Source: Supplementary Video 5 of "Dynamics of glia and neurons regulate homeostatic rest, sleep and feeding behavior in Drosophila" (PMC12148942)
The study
The authors use two-photon imaging over many hours in head-fixed adult female flies walking on an air-supported ball in virtual reality, and ask how calcium in glia and sleep-related neurons relates to behaviour and time of day.

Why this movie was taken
It is one of six example long recordings. Ensheathing glia express the calcium sensor jGCaMP8m (56F03-GAL4); the imaged region includes the ellipsoid body (EB) and fan-shaped body (FB), not outlined here. Left: raw fluorescence, false colour, each image a 1 s average (60 frames), recorded about once a minute. The arc around it gives the orientation of the virtual stripe (blue by day, gray by night; fly's head points up). Right: infrared side view with an automatic behaviour label. Bottom: ball velocity, classified behaviours, and ΔF/F for EB (green) and FB (blue); gray shading is night (12 h light–dark cycle). A feeder brings food about every 4 h. Clock at top, 0 to about 43 h. No scale bar.

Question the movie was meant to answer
How, if at all, does glial calcium in the two regions vary with behaviour and time of day?

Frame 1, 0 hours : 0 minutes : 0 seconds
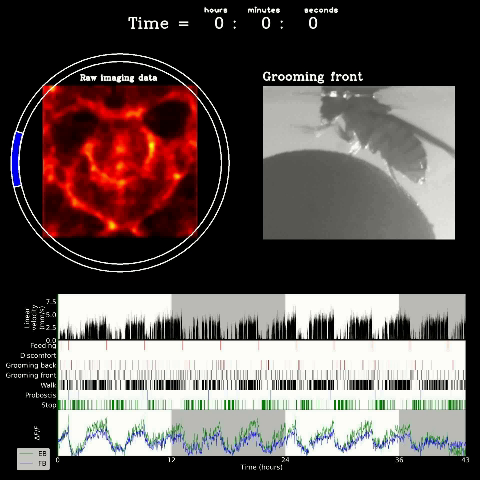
Ensheathing glia line the borders of the central-brain neuropils, enclosing compartments of axons, dendrites and synapses while mostly staying at their edges. Here jGCaMP8m shows them as a network of bright sheaths around darker territories. The curved sheath at the midline probably bounds the ellipsoid body, and the broader converging sheaths probably include the fan-shaped body's margins, though neither is outlined. Other work ties the ellipsoid body to heading and sleep need, the fan-shaped body to navigation and sleep control, and ensheathing glia to transmitter clearance, metabolism and sleep. Glial calcium could therefore track hours of neural activity or metabolic demand. The experiment tests this by letting a fly walk, rest, groom and eat through light and dark, with food arriving about every 4 hours.

At the start, in the light phase, the fly is awake and grooming with its front legs raised toward its head. Glial calcium is intermediate in both regions. One image cannot separate high calcium from dense membrane or sensor, so bright spots along the sheaths need not be active sites. The traces, already drawn for the whole recording, show slow, nearly parallel swings in both regions, repeating several times per day. That makes feeding and activity stronger candidates than the light cycle alone.

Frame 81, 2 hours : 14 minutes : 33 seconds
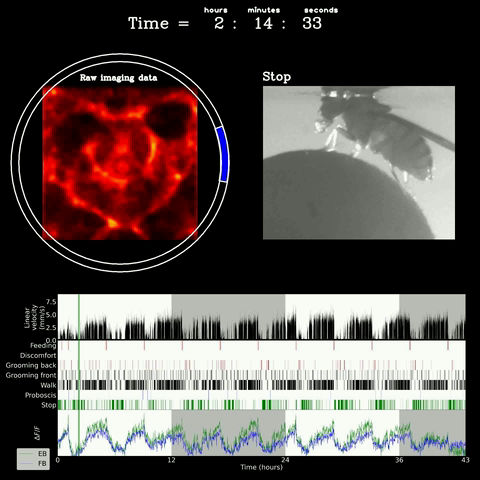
The ensheathing glia have dropped to a low-calcium state after a meal, and the fly is now standing still. The EB and FB traces climb together over roughly the first hour, fall steeply at the feeding mark near 1.1 hours, and are now just above their trough. The sheaths are dimmer, most clearly around and within the presumed EB, but their layout is unchanged, which points to less calcium rather than moved glia. Because both traces later rebound, bleaching cannot explain the fall.

During the first minute and a half, the fly goes from grooming to walking without a clear calcium change, so the glia do not simply follow each act. The fly also stops often in the first hour while calcium is rising, so stopping alone is probably not enough to lower it. The fall starts at the meal and is nearly complete within about half an hour, before stops become dense again near 1.6 hours. Feeding may therefore trigger the reset through a nutrient or satiety signal, with the later quiescence helping to keep calcium low. One cycle cannot prove that.

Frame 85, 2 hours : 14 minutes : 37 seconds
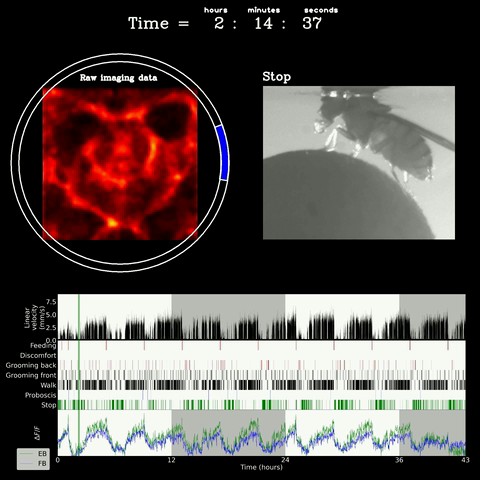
The ensheathing glia remain in their low-calcium state, and the fly is still standing in the same posture, with the virtual stripe almost unmoved. Only four seconds have passed. The small brightness differences along the sheaths and inside the presumed EB are mixed in direction and no larger than flicker between brief averages, so they do not show calcium starting to recover. This steadiness fits a signal that drifts over tens of minutes, but the interval is too short to test whether rest is holding calcium down.

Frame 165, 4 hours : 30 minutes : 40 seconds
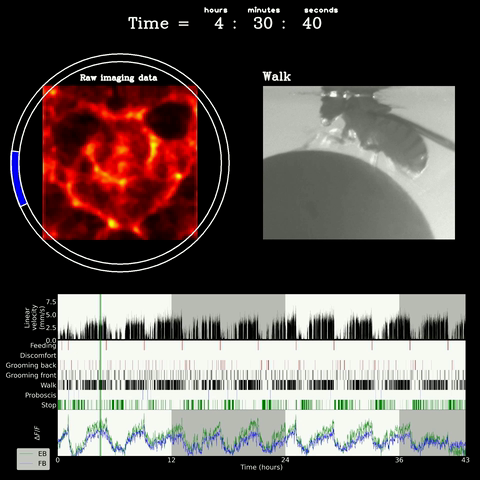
The ensheathing glia have recharged their calcium while the fly has gone from quiet standing to sustained walking. Calcium stayed low through the last minute and a half of the stop. By now the sheath around the presumed EB, its interior and the converging outer sheaths are all brighter in an unchanged layout. The traces show both regions climbing over about an hour and then levelling off, with EB rising above FB. Both share one drive, perhaps stronger or better detected around the EB.

The recovery occurs in constant light and before the next meal, marked near 5 hours, so it needs neither a light change nor food. It roughly coincides with the start of dense walking, which fits a slow integration of neural activity, arousal or metabolic load, probably through transmitter and ion handling. Growing hunger could produce the same rise and also drive the walking. The coming meal, which arrives during walking, should help separate these explanations.

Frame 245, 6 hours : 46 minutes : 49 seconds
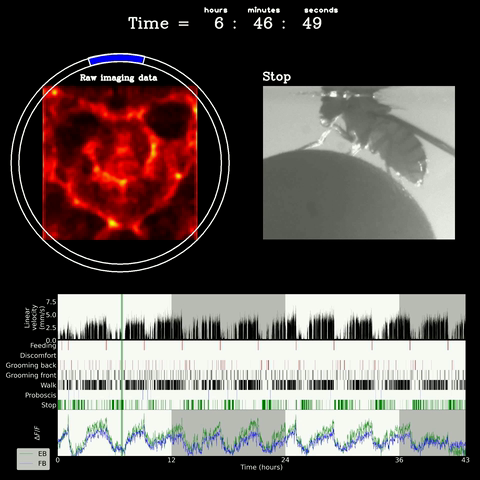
The ensheathing glia have discharged their calcium again, and the fly has gone from walking to quiet standing after its meal. Before that, calcium held at its plateau for a minute and a half while the fly walked, stopped briefly, groomed and walked on, so a short pause does not lower it. By now the presumed EB sheath, its interior and the outer sheaths are dimmer in an unchanged layout. The traces show calcium falling in both regions from about the meal near 5 hours, reaching a trough in roughly an hour, with EB dropping further and nearly meeting FB.

jGCaMP8m responds in well under a second, so this slow decline reflects the glia, not sensor lag. Sustained fast walking ends at the meal, but dense stops come only about half an hour later, when more than half of the fall is already over. The remaining fall accompanies those stops, all still in light. The order suggests two steps: a meal-linked drop, through satiety, nutrients or reduced walking, followed by clearance during prolonged rest. Standing alone does not show that the fly is asleep.

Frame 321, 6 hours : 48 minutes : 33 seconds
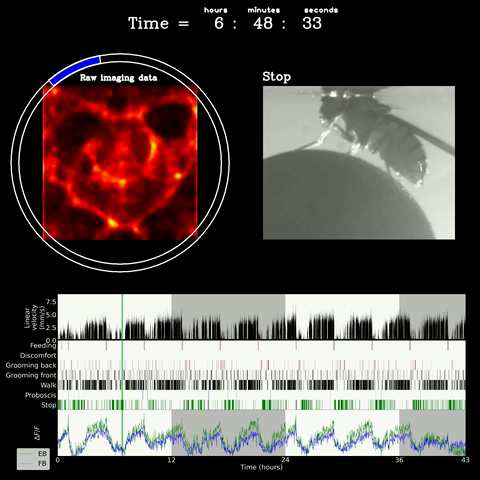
The ensheathing glia stay at their post-meal calcium trough while the fly keeps standing. The sheath around the presumed EB, its interior and the outer sheaths vary only within flicker, and both traces are still at their floor. After nearly two hours without a recorded meal, calcium has neither kept falling nor begun a clear recovery, so the glia probably sit near a resting balance of calcium entry and removal.

The virtual stripe swings about 25 degrees in small steps although the fly's posture looks the same, so slight leg adjustments or ball drift probably turned the ball. In other work, a bump of neuronal activity in the EB moves with heading. Here the brightest stretch of sheath stays in place, which suggests that it reflects fixed glial structure or sensor density and not a heading signal. A small turn or visual shift is therefore not enough to raise calcium across these glia. Whether the fly is asleep remains open.

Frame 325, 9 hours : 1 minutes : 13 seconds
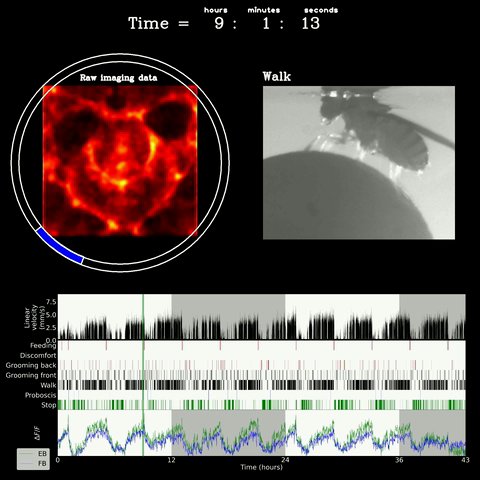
The ensheathing glia have recharged a third time, as the fly went from quiet standing to walking with its abdomen carried higher. The sheath around the presumed EB, spots in its interior and the outer sheaths are all brighter in nearly the same layout, though a slight tissue shift may sharpen some interior spots. The traces leave their floor near 7.1 hours, within minutes of dense walking resuming, rise steeply for the first half hour or so and then more gently until about 9 hours, with EB again rising above FB.

This build-up during wakefulness, in constant light and before the next meal mark, fits an accumulating neural or metabolic load that approaches a ceiling as calcium removal catches up with entry. A quick response to renewed activity may supply the steep early part. Mounting hunger remains possible, although a hunger signal alone would not obviously start so close to the moment when walking resumes.

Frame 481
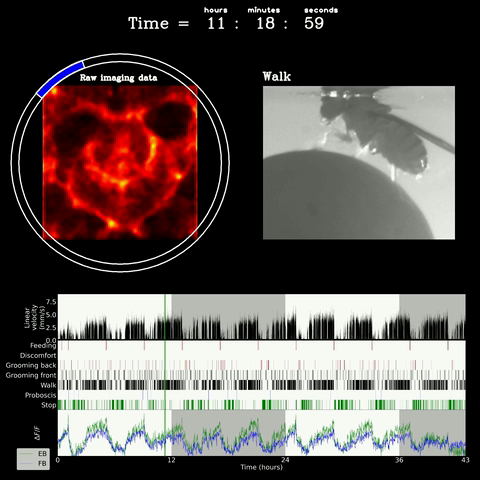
The ensheathing glia have passed through a shallower reset and are only partly recharged, although the fly is walking now as it was before. In the last minutes of the previous rise, calcium stayed high through walking and grooming. By now the sheath around the presumed EB, spots in its interior and the outer sheaths are modestly dimmer. The traces spike briefly at the meal near 9 hours, fall, bottom out near 10 hours above their earlier floor, and are creeping upward.

The early fall is as steep as after the meal near 5 hours and takes place with few stops. What is missing is the further drop that came with dense stops in that cycle, and stops are sparser here. That fits a meal-linked drop followed by rest-dependent clearance. The same behaviour occurs at different calcium levels, so the glia do not report current walking. This climb is slow despite dense, slightly faster walking, so calcium does not simply add up locomotion; neural or metabolic load, hunger or time of day probably also sets the rate. It is still light, so darkness did not cause the lower level.

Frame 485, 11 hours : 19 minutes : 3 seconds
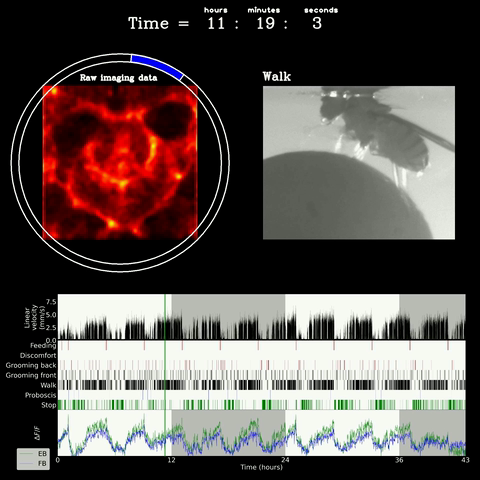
The fly is actively steering as it walks: in four seconds its legs take new positions on the ball and the virtual stripe swings a net 55 degrees or so, from the fly's front left to its front right. If the stripe is coupled to the ball in the usual way, the fly has turned left. In other work, a turn this size shifts the heading bump of EB neurons within a second or so.

The ensheathing glia give no independent reading of that turn. Their image matches the last one even in its fine grain, so it is the same one-second average still on display, since a new one appears only about every half minute. The unchanged sheath around the presumed EB therefore cannot show whether glial calcium ignores steering. The traces still place both regions in their partly recharged state, a slow level on which these rapid movements are superimposed.

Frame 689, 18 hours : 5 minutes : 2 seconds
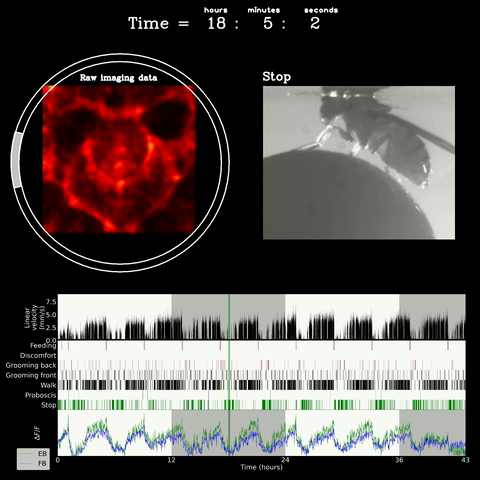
The ensheathing glia have completed their partial recharge, then passed through two more discharges, ending in a deep low-calcium state with the fly standing in the dark. The traces keep rising across lights-off at 12 hours, fall after the meal near 13 hours, rebuild towards 17 hours and fall again after the next meal. Darkness therefore neither triggers the fall nor prevents the recharge, and feeding and activity still pace the cycle. The sheath around the presumed EB and the outer sheaths are now dimmer in the same layout.

After both meals most of the fall comes in the first half hour, before stops become dense, so a meal-linked signal or the accompanying drop in walking probably starts it. Between the meals, however, the traces make a small rebound and a second dip near 15 hours, during a stop-rich spell with no meal marked. Prolonged rest can therefore probably lower calcium without food. Just before the current stop, the fly walked while calcium was already low, so a brief step or two does not refill the signal. That fits slow integration, probably of neural or metabolic load, rather than a movement readout.

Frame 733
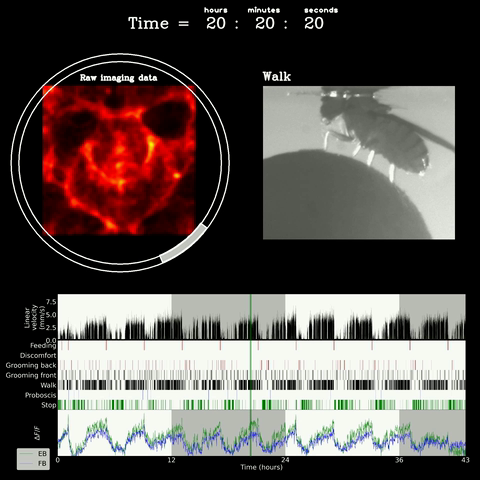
The ensheathing glia have recharged fully in darkness, as the fly went from standing to sustained walking. Calcium stayed at its floor through the remaining 40 seconds or so of the stop. By now the sheath around the presumed EB, spots in its interior and the outer sheaths are clearly brighter in the same layout, though interior detail still flickers between images taken seconds apart while the fly walks. The traces leave their floor near 18.5 hours, about when dense stops end, and climb for one to two hours as walking becomes nearly continuous, with EB again above FB.

This night-time rise reaches the height of the daytime ones. It takes about an hour and a half to get most of the way, slower than the rise after 7 hours but faster than the one after 10 hours, both in light. That weakens my suggestion that time of day limits the rate. Time awake and active, probably through neural or metabolic load, better fits the cycle. Hunger is not excluded, because the rise again precedes the next meal, marked near 21 hours.

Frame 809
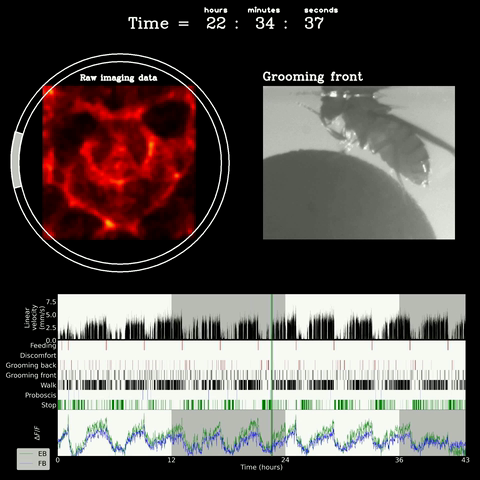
The ensheathing glia have discharged again in constant darkness, and the fly is now grooming its front legs and head near the calcium trough. The traces peak around the meal near 21 hours and fall in both regions over about an hour, with EB dropping further and rejoining FB. The presumed EB sheath and its interior spots are clearly dimmer and the outer sheaths less so, while a bright spot where those sheaths converge persists, probably marking dense membrane or sensor.

Before the fall, the fly kept walking and the virtual stripe ranged widely around it, yet the brightest EB sheath stretch stayed put across updated images. This strengthens the view that the pattern is not a heading signal. Front grooming has now occurred at intermediate, high and low calcium, so this act does not set the level. Some walking continues for the first minutes after the meal, and calcium loses more than half of its fall before dense stops set in almost half an hour later. A meal-linked start again fits, with sustained rest, probably including sleep, completing the discharge.

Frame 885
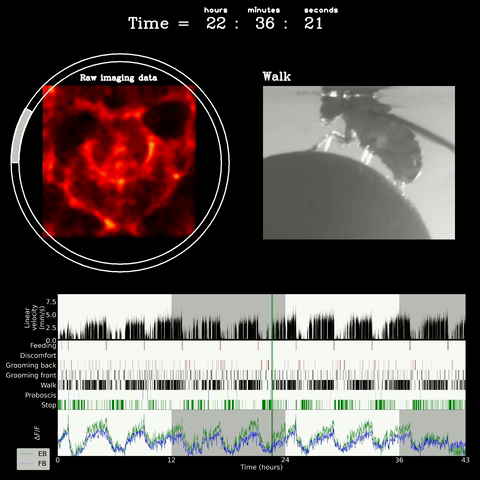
The fly shifts from prolonged grooming back to walking while its ensheathing glia are near their post-meal low, and a first slight brightening comes before the walk. Its front legs work at the head for about a minute and a half, then return to the ball within the last 20 seconds. The virtual stripe, which had drifted about 20 degrees rearward, swings some 30 degrees forward as the legs regain the ball.

The presumed EB sheath, its interior and even the bright spot where the outer sheaths converge look roughly a tenth brighter in an image that arrives while the fly is still grooming, without sideways tissue movement. It could be the first step of recharge, since both traces have just left their floor, or a small change of focus. It is no larger than the flicker between images in other active bouts. No new glial image appears after walking begins, so this episode cannot show whether movement onset adds calcium. It does show that the brightening did not need walking.

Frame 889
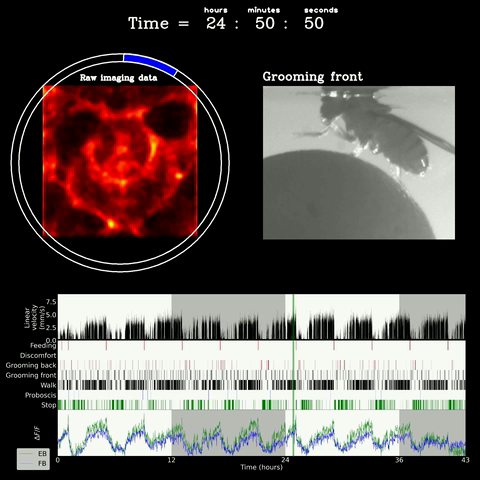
The ensheathing glia have recharged again across the dark-to-light transition, and the awake fly is now front-grooming, forelegs lifted off the ball, about 20 minutes before its next meal. The presumed EB sheath, its interior and the spots along the outer sheaths are brighter in the same layout, and both traces have climbed from their trough to near a peak.

The rise begins in darkness, so lights-on did not start it, and the traces show no obvious step at 24 hours. Because walking also becomes denser around then, light could still have helped the later climb. The rise takes more than two hours, slower than the previous night-time one, with walking at first broken by scattered stops. That fits a load which builds with waking activity and is partly cleared during pauses. The abdomen also looks slimmer than soon after the last meal, though posture differs. Digestion, and with it hunger, has probably advanced alongside, so time since feeding remains a rival explanation.

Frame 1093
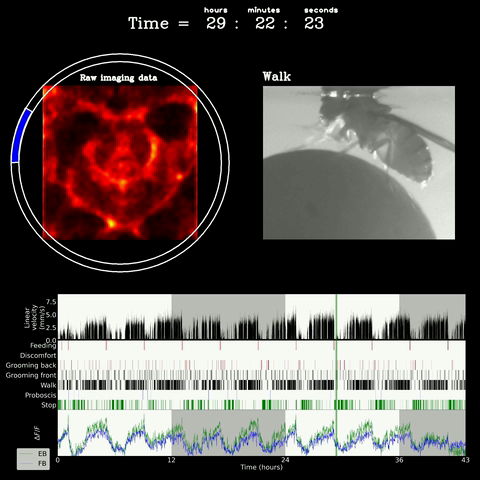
The ensheathing glia have run through one more discharge and recharge and are now well into another discharge, while the fly is active. Both traces drop after the meal near 25 hours, reach a trough a little after 26, climb during nearly continuous walking to a peak by about 29, then turn down at the next meal. Roughly a quarter of an hour after that meal, the presumed EB sheath and interior are modestly dimmer than before the previous meal, in the same layout. The fly's abdomen is visibly fuller, with a pale translucent patch and stretched bands, as expected from recent food.

The fly grooms its rear, walks, grooms its front and walks again within the last minute, so it is awake as calcium falls. However, the stop record shows a dense patch of stops in the first ten minutes or so after this meal, so rest may have contributed to the start of this fall. The meal near 25 hours is more telling: apart from a short stop at the meal itself, stops stay sparse for half an hour while about two thirds of the fall takes place. A meal-linked signal, perhaps gut stretch or nutrients, may therefore start the discharge, although walking also drops by more than half then, and rest probably deepens it.

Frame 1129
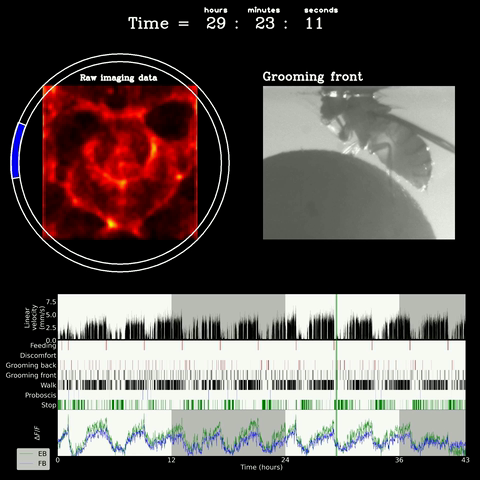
The fly is awake and active during the post-meal discharge, switching between walking and front grooming before settling into grooming. During the alternation the virtual stripe swings about 20 degrees rearward and back within some 16 seconds. Once the forelegs stay near the head, the stripe barely moves, as expected when stepping stops turning the ball. Cleaning food from the mouthparts is a plausible reason for grooming soon after a meal, but the target cannot be resolved.

The ensheathing glia show no calcium step at these switches: the presumed EB sheath, its interior and the outer sheaths vary only within flicker. A decline spread over an hour or more would change too little in 48 seconds to see, so this does not show that discharge has paused. The stop record marks dense stops in the first ten minutes after the meal and again from about half an hour, so the fly has roused between two quiet spells. Lowered calcium therefore coexists with waking activity here, but rest cannot be excluded as part of the cause.

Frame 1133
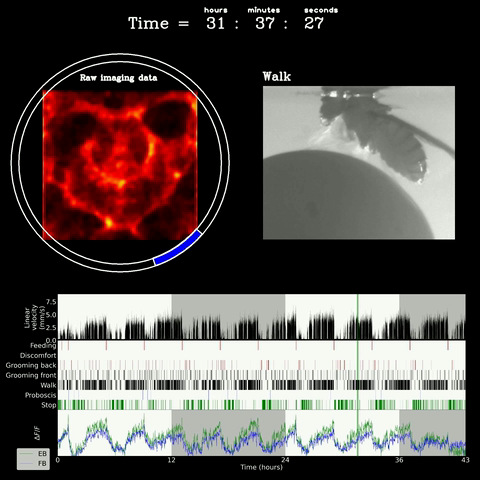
The ensheathing glia have finished the post-meal discharge and are partway through another recharge, with the fly now walking. Both traces fall after the meal near 29 hours, pass through a trough around 30, and then climb as dense stops give way to mostly continuous walking. EB is again pulling above FB. The presumed EB sheath, its interior spots and parts of the outer sheaths are modestly brighter in the same layout, as expected midway through a rise.

The trough is about as deep as the one near 26 hours, with EB and FB again almost meeting, although dense stops last longer here. Extra stopping therefore buys little further fall, as if calcium reaches a floor where entry and removal balance. The recharge starts while stops are still frequent and speeds up as walking takes over, again in unbroken light and well before the next meal, which fits waking neural or metabolic load. The abdomen now looks slimmer, so food has probably been processed, and returning hunger remains a rival.

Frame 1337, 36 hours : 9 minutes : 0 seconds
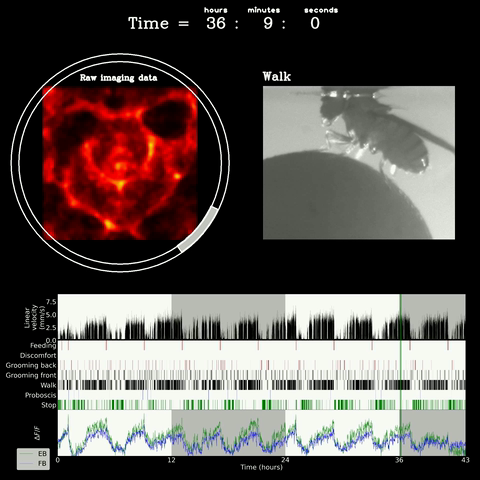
The ensheathing glia have emptied and recharged once more, and calcium is now raised with the fly walking just after its second lights-off. Both traces fall after the meal near 33 hours, reach a trough around 34 and climb as dense stops give way to walking, with EB above FB again. Near the trough the fly is awake and front-grooming, so low calcium does not mean that it is asleep. The presumed EB sheath and its interior spots are now modestly brighter than during that grooming, in the same layout.

Neither trace shows an obvious step at 36 hours, and the climb began in light, so darkness is again not the driver. The fly's abdomen lacks the pale, swollen look it had soon after the meal near 29 hours, as expected about three hours after food. An emptying gut therefore remains a possible partner of this rise, alongside waking neural or metabolic load. Abdomen shape is only a rough guide, because posture changes it within seconds.

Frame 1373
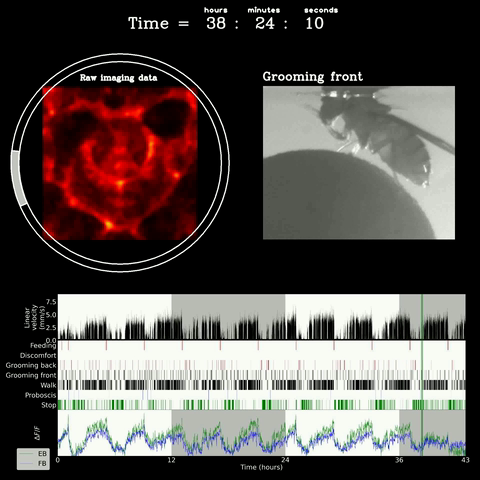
The ensheathing glia have discharged again in darkness, and the fly is awake and front-grooming near the post-meal calcium low. Beforehand, a stop of a few seconds within a walking bout left no clear dimming in the next image, which is too brief to test rest but again shows that calcium does not follow each pause. Both traces fall after the meal near 37 hours, when dense stops replace most walking. The presumed EB sheath, its interior and the outer sheaths are now dimmer in the same layout, while the spot where the outer sheaths converge persists.

Fast walking stops at this meal, and most of the fall is over by about 20 minutes, when dense stops are setting in. Meal, loss of walking and rest therefore follow each other too closely here to separate. A meal-linked signal followed by rest-dependent clearance still fits, but this cycle adds no independent support for either step.

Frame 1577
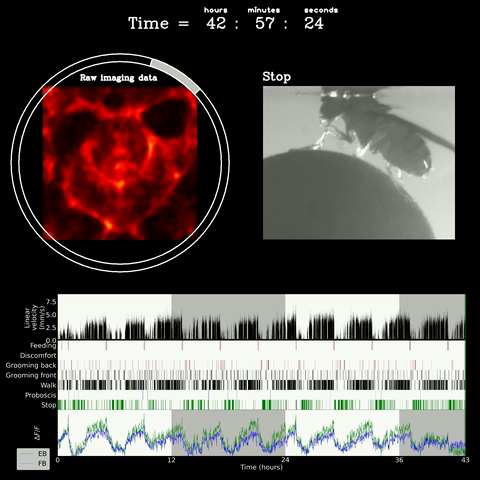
The ensheathing glia have made one last, shallow recharge, and the recording ends at low calcium with the fly standing in the dark after a brief walk. Both traces rise modestly from the trough near 38 hours and sag slightly during dense walking. After the meal near 41 hours, when stops become dense at once, the EB trace drops sharply but FB loses only a little. The presumed EB sheath hardly brightens at about 40.7 hours and does not visibly dim after short stops within that minute, again setting a momentary pause apart from sustained rest.

EB now sits below FB in the traces, reversing their usual order. The displayed sheaths do not show that reversal: the presumed EB interior is as bright, relative to the presumed FB territory, as before the meal. The late EB drop is therefore probably a baseline or region problem, not deeper clearance. Raw brightness has also sunk over two days, so bleaching or focus drift may have shrunk the weak last rise. An earlier night rise was full, so darkness alone does not explain it.

Across about 43 hours, glial calcium follows the roughly four-hourly cycle of meals, rest and waking activity more closely than the light cycle. Waking load, with a meal-linked drop and rest-dependent clearance, fits, but regular feeding leaves satiety and hunger entangled with rest.

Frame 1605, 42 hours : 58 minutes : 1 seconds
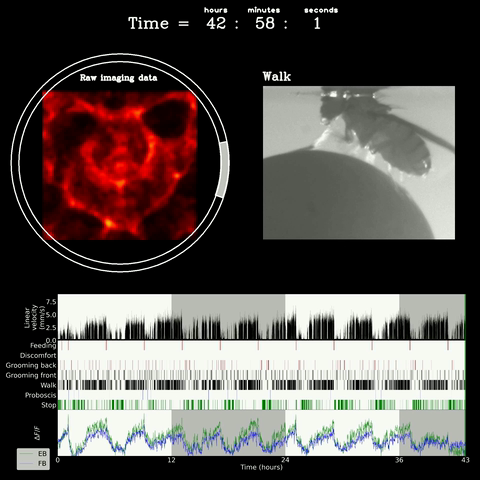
The ensheathing glia stay at their post-meal low as the fly resumes walking in the dark. The fly stands still for at least the first 12 seconds, with the virtual stripe fixed, and is walking within the next 8. The stripe then swings leftward past its head, behind it and round to its right side, roughly 300 degrees. If it is coupled to the ball as usual, the fly has turned right through most of a circle.

Unlike the earlier steering episode, a fresh glial image arrives during this bout, about 10 to 20 seconds after walking starts. The presumed EB sheath is no brighter; its brightest stretch is slightly dimmer but in place, and a small tissue shift could explain that. jGCaMP8m is fast enough to report a strong, sustained rise by then, so neither walking onset nor a large turn appears to trigger one. This fits slow integration over tens of minutes, though one image could miss a brief transient.

